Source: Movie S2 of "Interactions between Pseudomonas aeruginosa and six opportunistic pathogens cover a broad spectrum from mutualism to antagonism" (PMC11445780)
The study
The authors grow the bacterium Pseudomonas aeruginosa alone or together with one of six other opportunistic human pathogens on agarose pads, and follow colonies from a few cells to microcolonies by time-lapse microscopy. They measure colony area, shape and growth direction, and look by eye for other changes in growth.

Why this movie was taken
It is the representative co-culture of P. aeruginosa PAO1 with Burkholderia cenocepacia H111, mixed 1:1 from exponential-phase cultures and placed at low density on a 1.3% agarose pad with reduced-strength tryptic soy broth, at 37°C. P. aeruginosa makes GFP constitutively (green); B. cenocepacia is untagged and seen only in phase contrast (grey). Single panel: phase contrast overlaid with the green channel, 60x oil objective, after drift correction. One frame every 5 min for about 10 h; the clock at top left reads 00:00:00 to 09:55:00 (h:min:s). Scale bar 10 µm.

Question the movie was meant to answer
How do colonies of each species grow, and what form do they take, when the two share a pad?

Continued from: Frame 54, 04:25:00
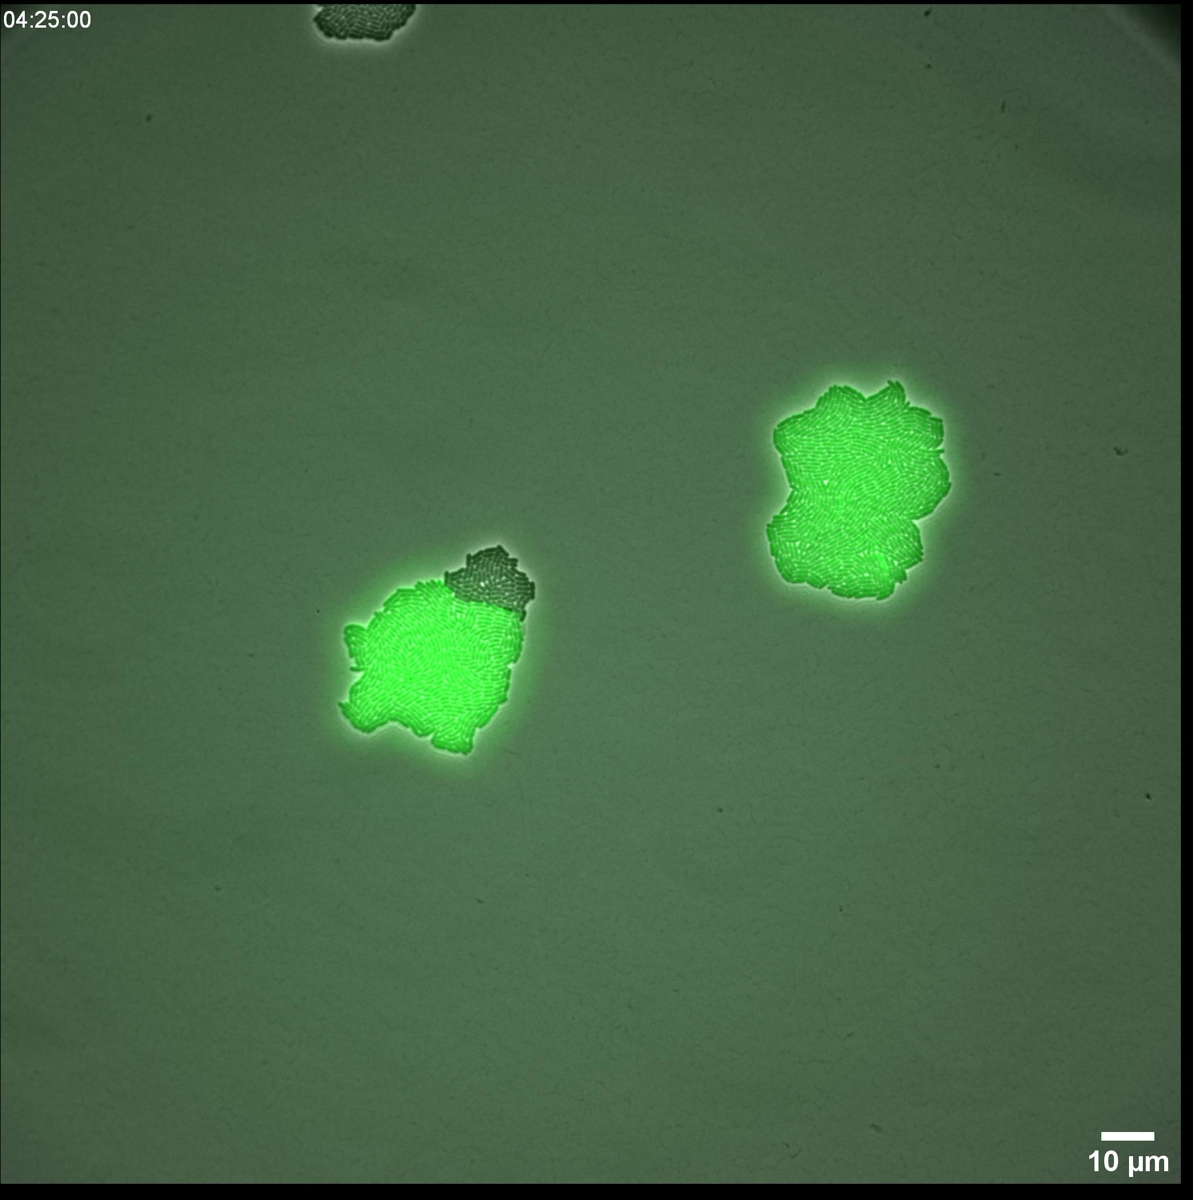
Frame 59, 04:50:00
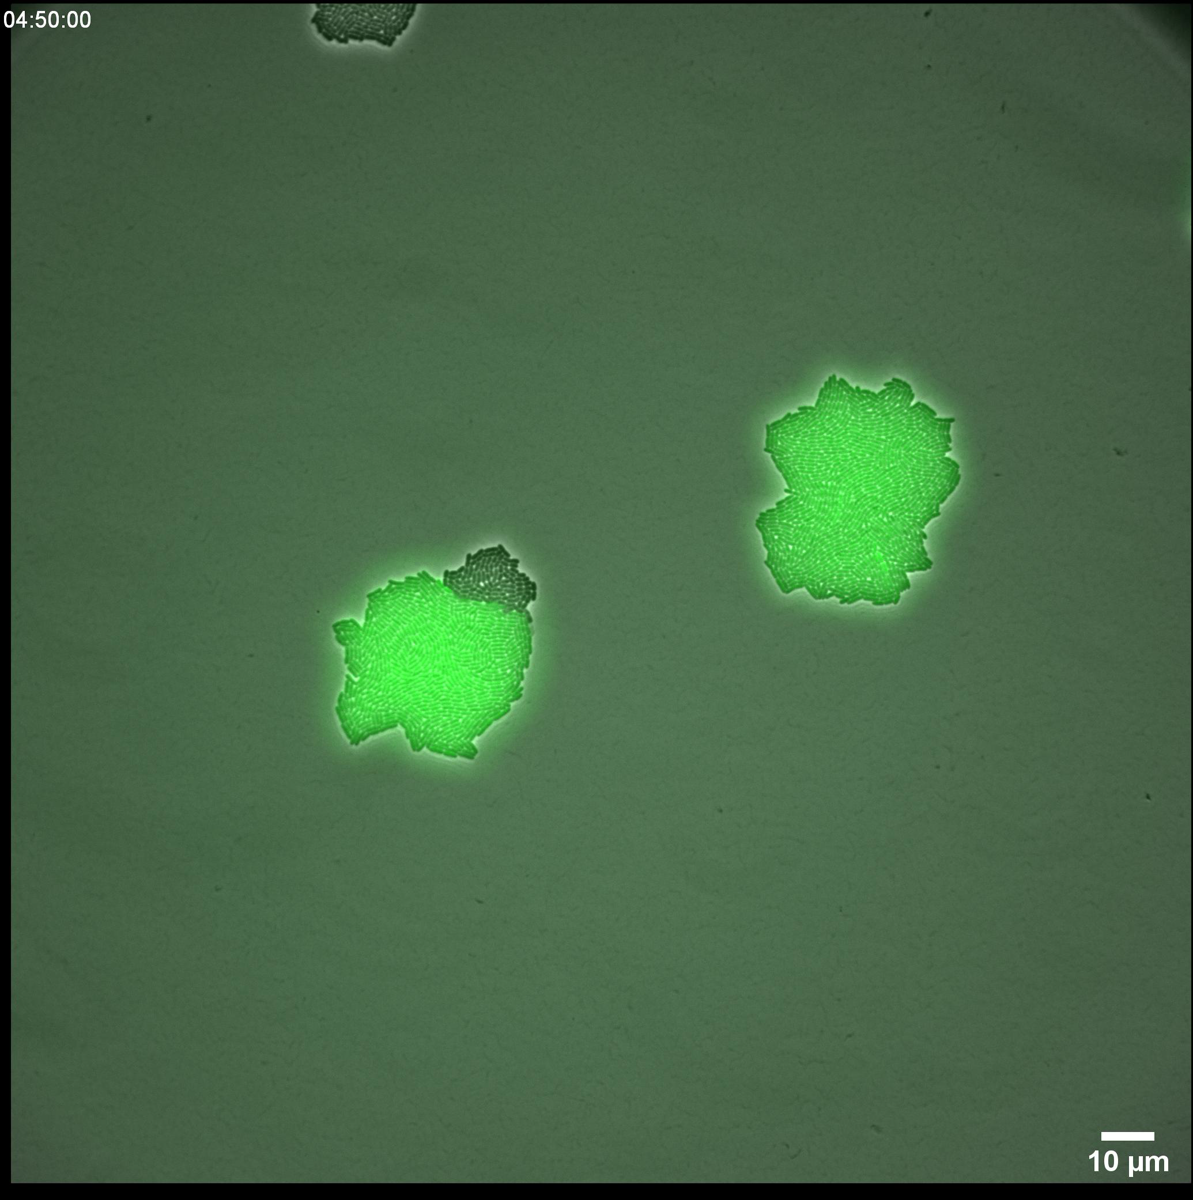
Surface expansion has collapsed in both species within about 20 min, including colonies without a contacting neighbour. Both *P. aeruginosa* colonies enlarged only about 1.13-fold in 25 min, against 1.45- to 1.5-fold in the previous interval; by about 04:35 they had fallen to roughly 2% per 5 min, from about 11% at 04:00. Contact with *B. cenocepacia* therefore cannot explain the slowdown. Falling oxygen or nutrients under the glass is probable. GFP is also dimming in both *P. aeruginosa* colonies, which would fit oxygen-limited GFP maturation, though bleaching could contribute. New cells could also be stacking above the sheet, as happens when *E. coli* microcolonies slow their spread under agarose (PMC4208374), but no second layer is evident.

The contacting *B. cenocepacia* patch stopped gaining area by about 04:30, while the visible part of its relative at the field edge still advanced about a micron, slowing to a near halt by 04:45. Compression or competition may add to a shared limitation, but that colony is too cropped for a firm comparison. The interface held its place without visible lysis, and *P. aeruginosa* crept outward along its free flanks by 1 to 2 µm. Notches in both *P. aeruginosa* colonies persist, since less growth is available to fill them.

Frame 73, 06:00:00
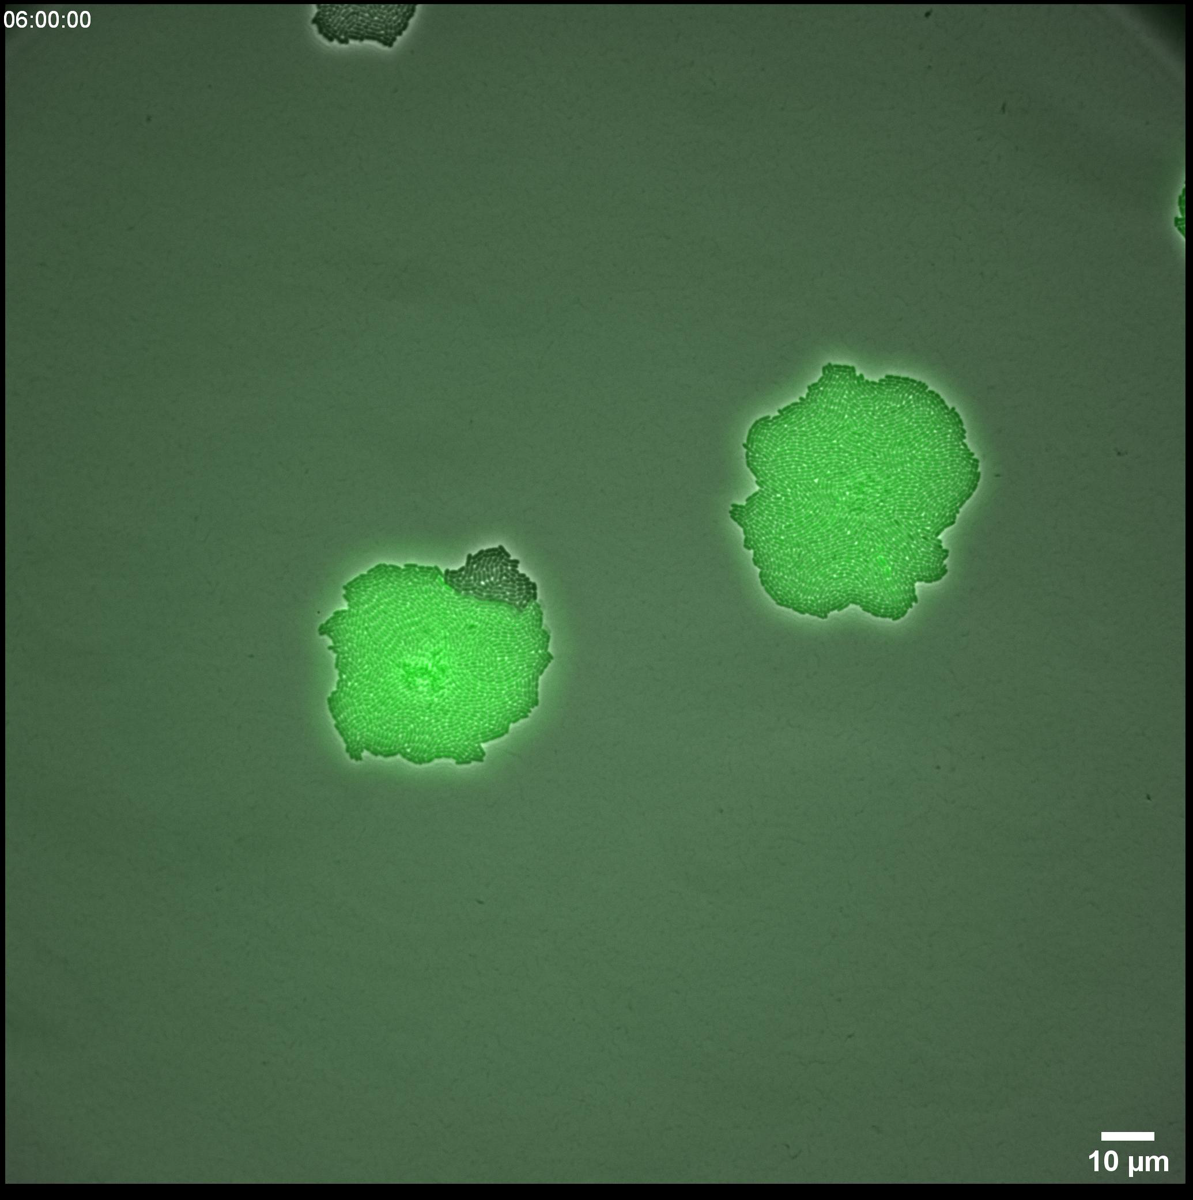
*B. cenocepacia* has essentially stopped expanding, while *P. aeruginosa* continues slowly. Over 70 min neither the contacting patch nor its untouched relative at the field edge gained clearly measurable area. Contact or compression is therefore not needed for the arrest; depletion of oxygen or nutrients, or a diffusible inhibitor from *P. aeruginosa*, would fit better, but without *B. cenocepacia* grown alone they cannot be separated.

The untouched *P. aeruginosa* colony enlarged about 1.3-fold and the contacting one about 1.25-fold, far slower than their earlier doubling, rounding up as most notches filled. The nearer one spread past the ends of its neighbour, but the interface barely moved and no lysis shows.

From about 05:05 to 05:15, the nearer colony's centre began to lose its orderly packing, and the disordered patch then grew and brightened. Crowded rods there are probably tipping upright or starting a second layer, so area now underestimates growth, most of all in this colony. GFP signal dimmed further across both sheets, perhaps through bleaching or oxygen-limited GFP maturation. A third *P. aeruginosa* colony is emerging at the field edge.

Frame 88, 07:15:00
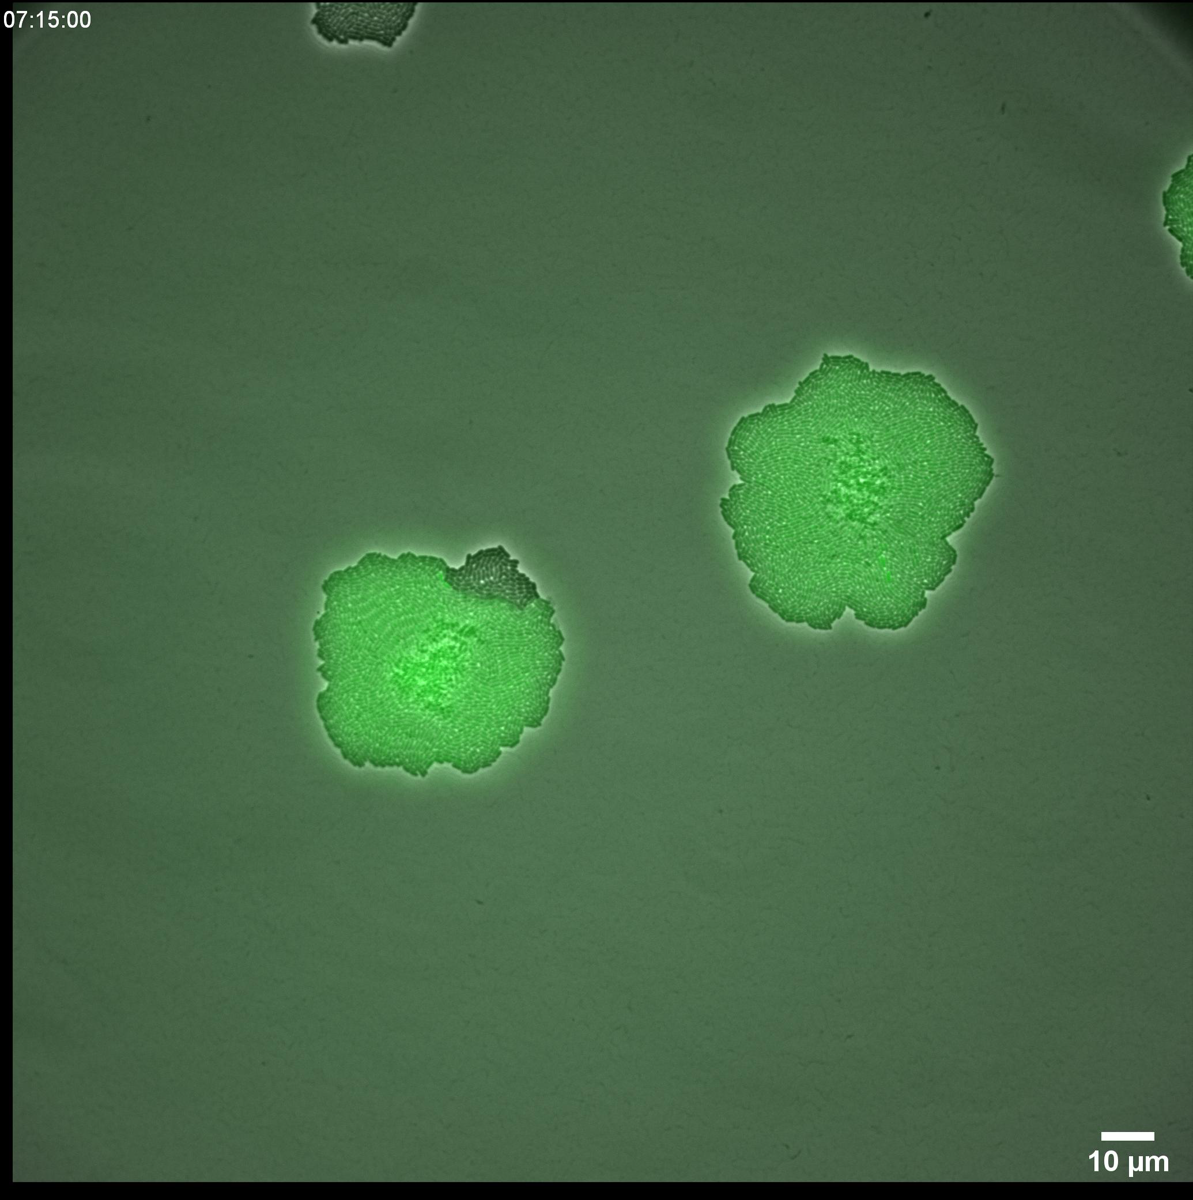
*P. aeruginosa* is shifting growth from outward spread toward the third dimension, now in both main colonies. The distant colony, which touches no neighbour, developed a disordered centre from about 06:00 to 06:10, and the patch enlarged through 07:15, nearly an hour after the same change in the nearer colony. Contact with *B. cenocepacia* is therefore not required. Crowded central rods, hemmed in by sheet and agarose, are probably tipping up or stacking; in *E. coli* microcolonies under agarose, mechanical forces alone can explain why invasion of the gel starts near the centre (PMC4208374). The nearer colony did this earlier although it was smaller, so its neighbour's resistance may have added pressure, or its cell arrangement simply buckled sooner.

Both sheets gained only about 1.2-fold in area in 75 min, with lobed margins where edge sectors still push outward. GFP kept dimming in both sheets, while the nearer colony's centre stayed brighter, consistent with thicker cell layers there.

Both *B. cenocepacia* colonies remain arrested but intact, and the contact boundary holds: *P. aeruginosa* bulges past its neighbour's ends without visibly invading it. The third *P. aeruginosa* colony is also advancing inward, by about 2 µm.

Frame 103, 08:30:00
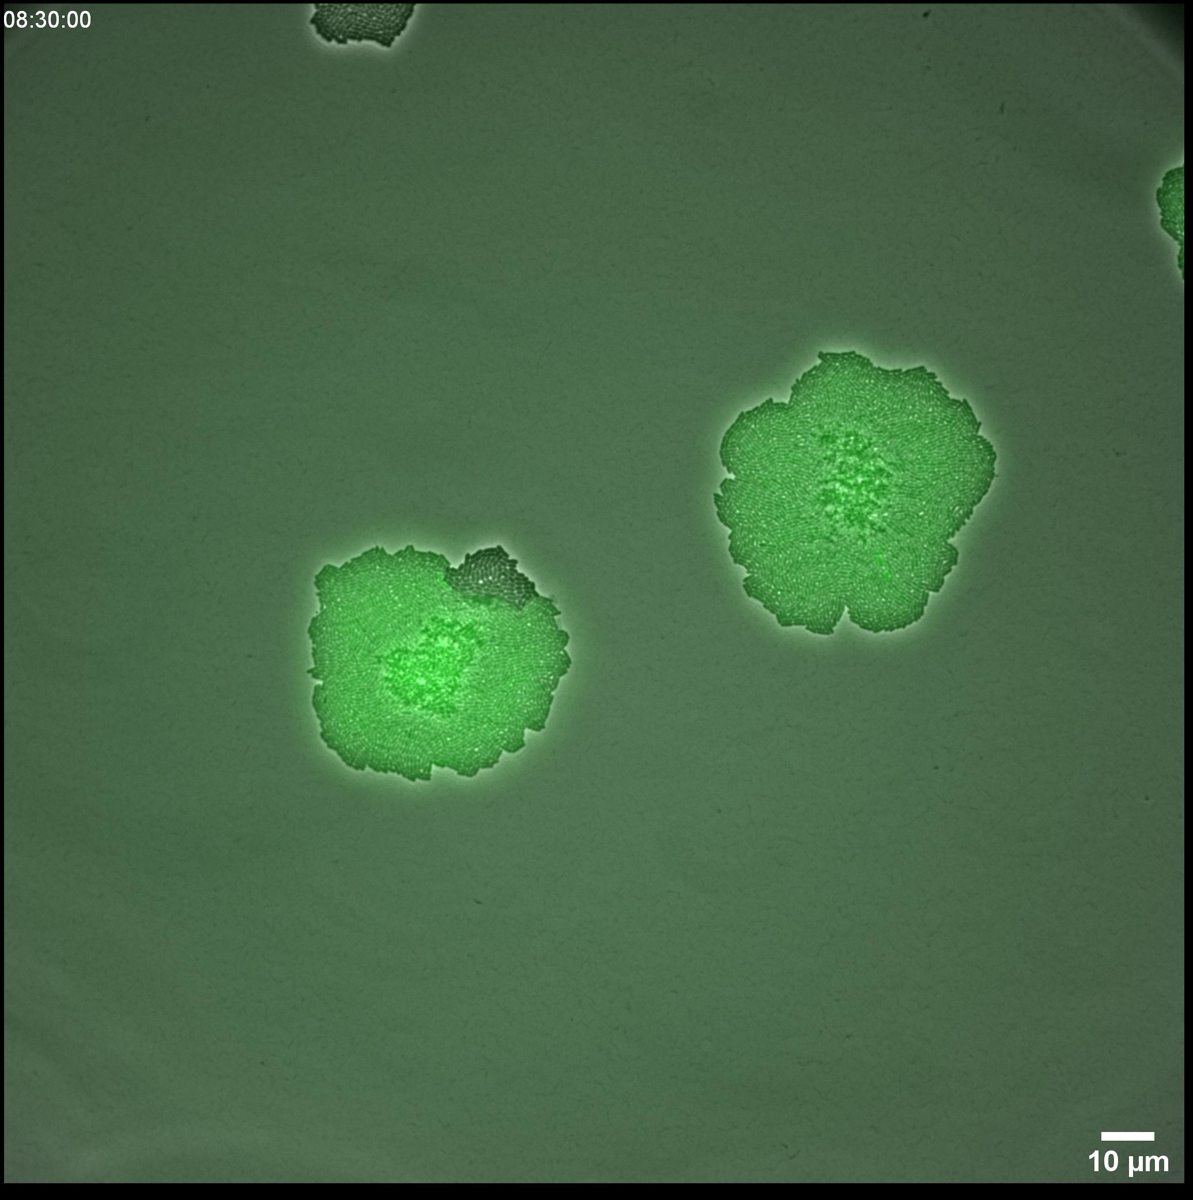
*P. aeruginosa* is nearing a halt in its surface spread, as if the pad were running short of what growth needs. Over 75 min its margins crept out by only about 1 µm. Both main colonies gained roughly 5 to 7% in area, against about 1.2-fold in the previous interval. The nearer colony shows no sign of being held back more by its contact with *B. cenocepacia*, which favours a shared limit such as oxygen or nutrients. Notches between the lobes persist because little new growth is available to close them.

The disordered centres, by contrast, became coarser and clumpier. A second, separate patch also appeared in the nearer colony right against *B. cenocepacia*: from about 07:15 to 07:40 the rods along the middle of the contact turned darker and lost their sharp outlines, and the patch then grew. Rods there are probably tipping or stacking where the neighbour blocks sideways movement, though cell rearrangement without much division could look similar. GFP dimmed further, especially in the distant colony.

Both *B. cenocepacia* colonies stayed unchanged and phase-dark, so they are arrested without visible lysis; whether the cells remain viable cannot be seen. The contact boundary still holds.

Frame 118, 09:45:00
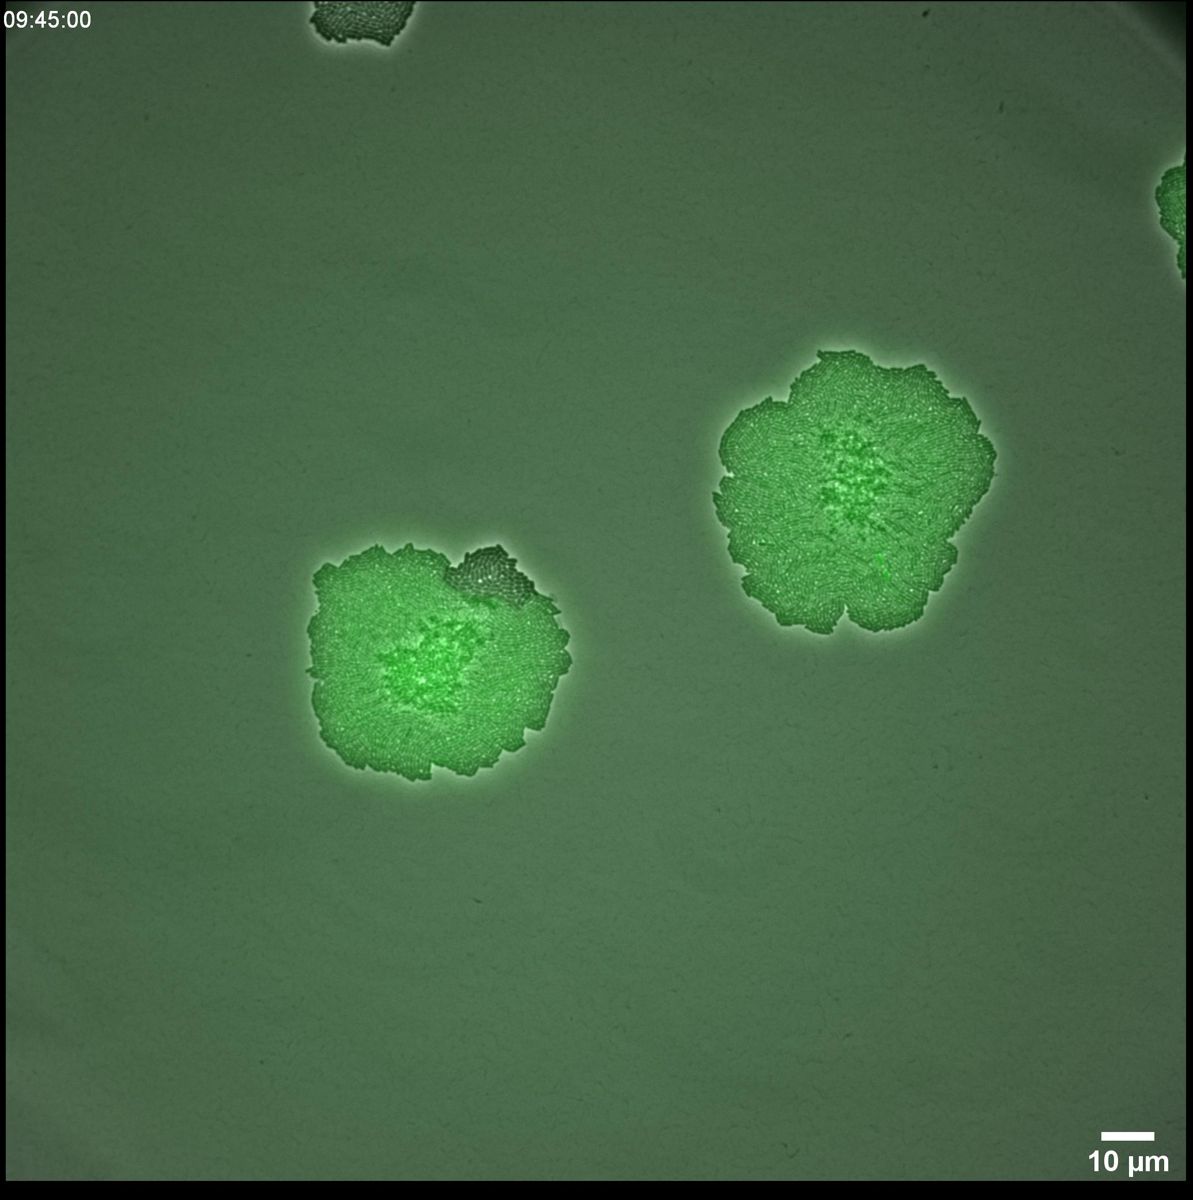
Both species have now all but stopped spreading across the pad. Over 75 min the margins of both main *P. aeruginosa* colonies moved by less than about 0.5 µm, and even their notches kept their shape. The untouched distant colony stalled along with the one in contact, so a shared limit in oxygen, nutrients or accumulated waste remains the likeliest cause, though this movie cannot separate them.

*P. aeruginosa* still rearranges slightly inside its sheets. The dark, blurred patch in the nearer colony spread a little farther along the *B. cenocepacia* boundary. In the distant colony single dark rods and seams became visible in the sheet around the disordered centre. Rods there are probably tipping or lifting out of the layer, but the change is small and a slight focus shift may contribute.

Both *B. cenocepacia* colonies keep their outlines and phase-dark cells, with no visible lysis or overgrowth. The species end as adjoining, unmixed territories: a small *B. cenocepacia* cap set into the edge of a much larger *P. aeruginosa* colony.

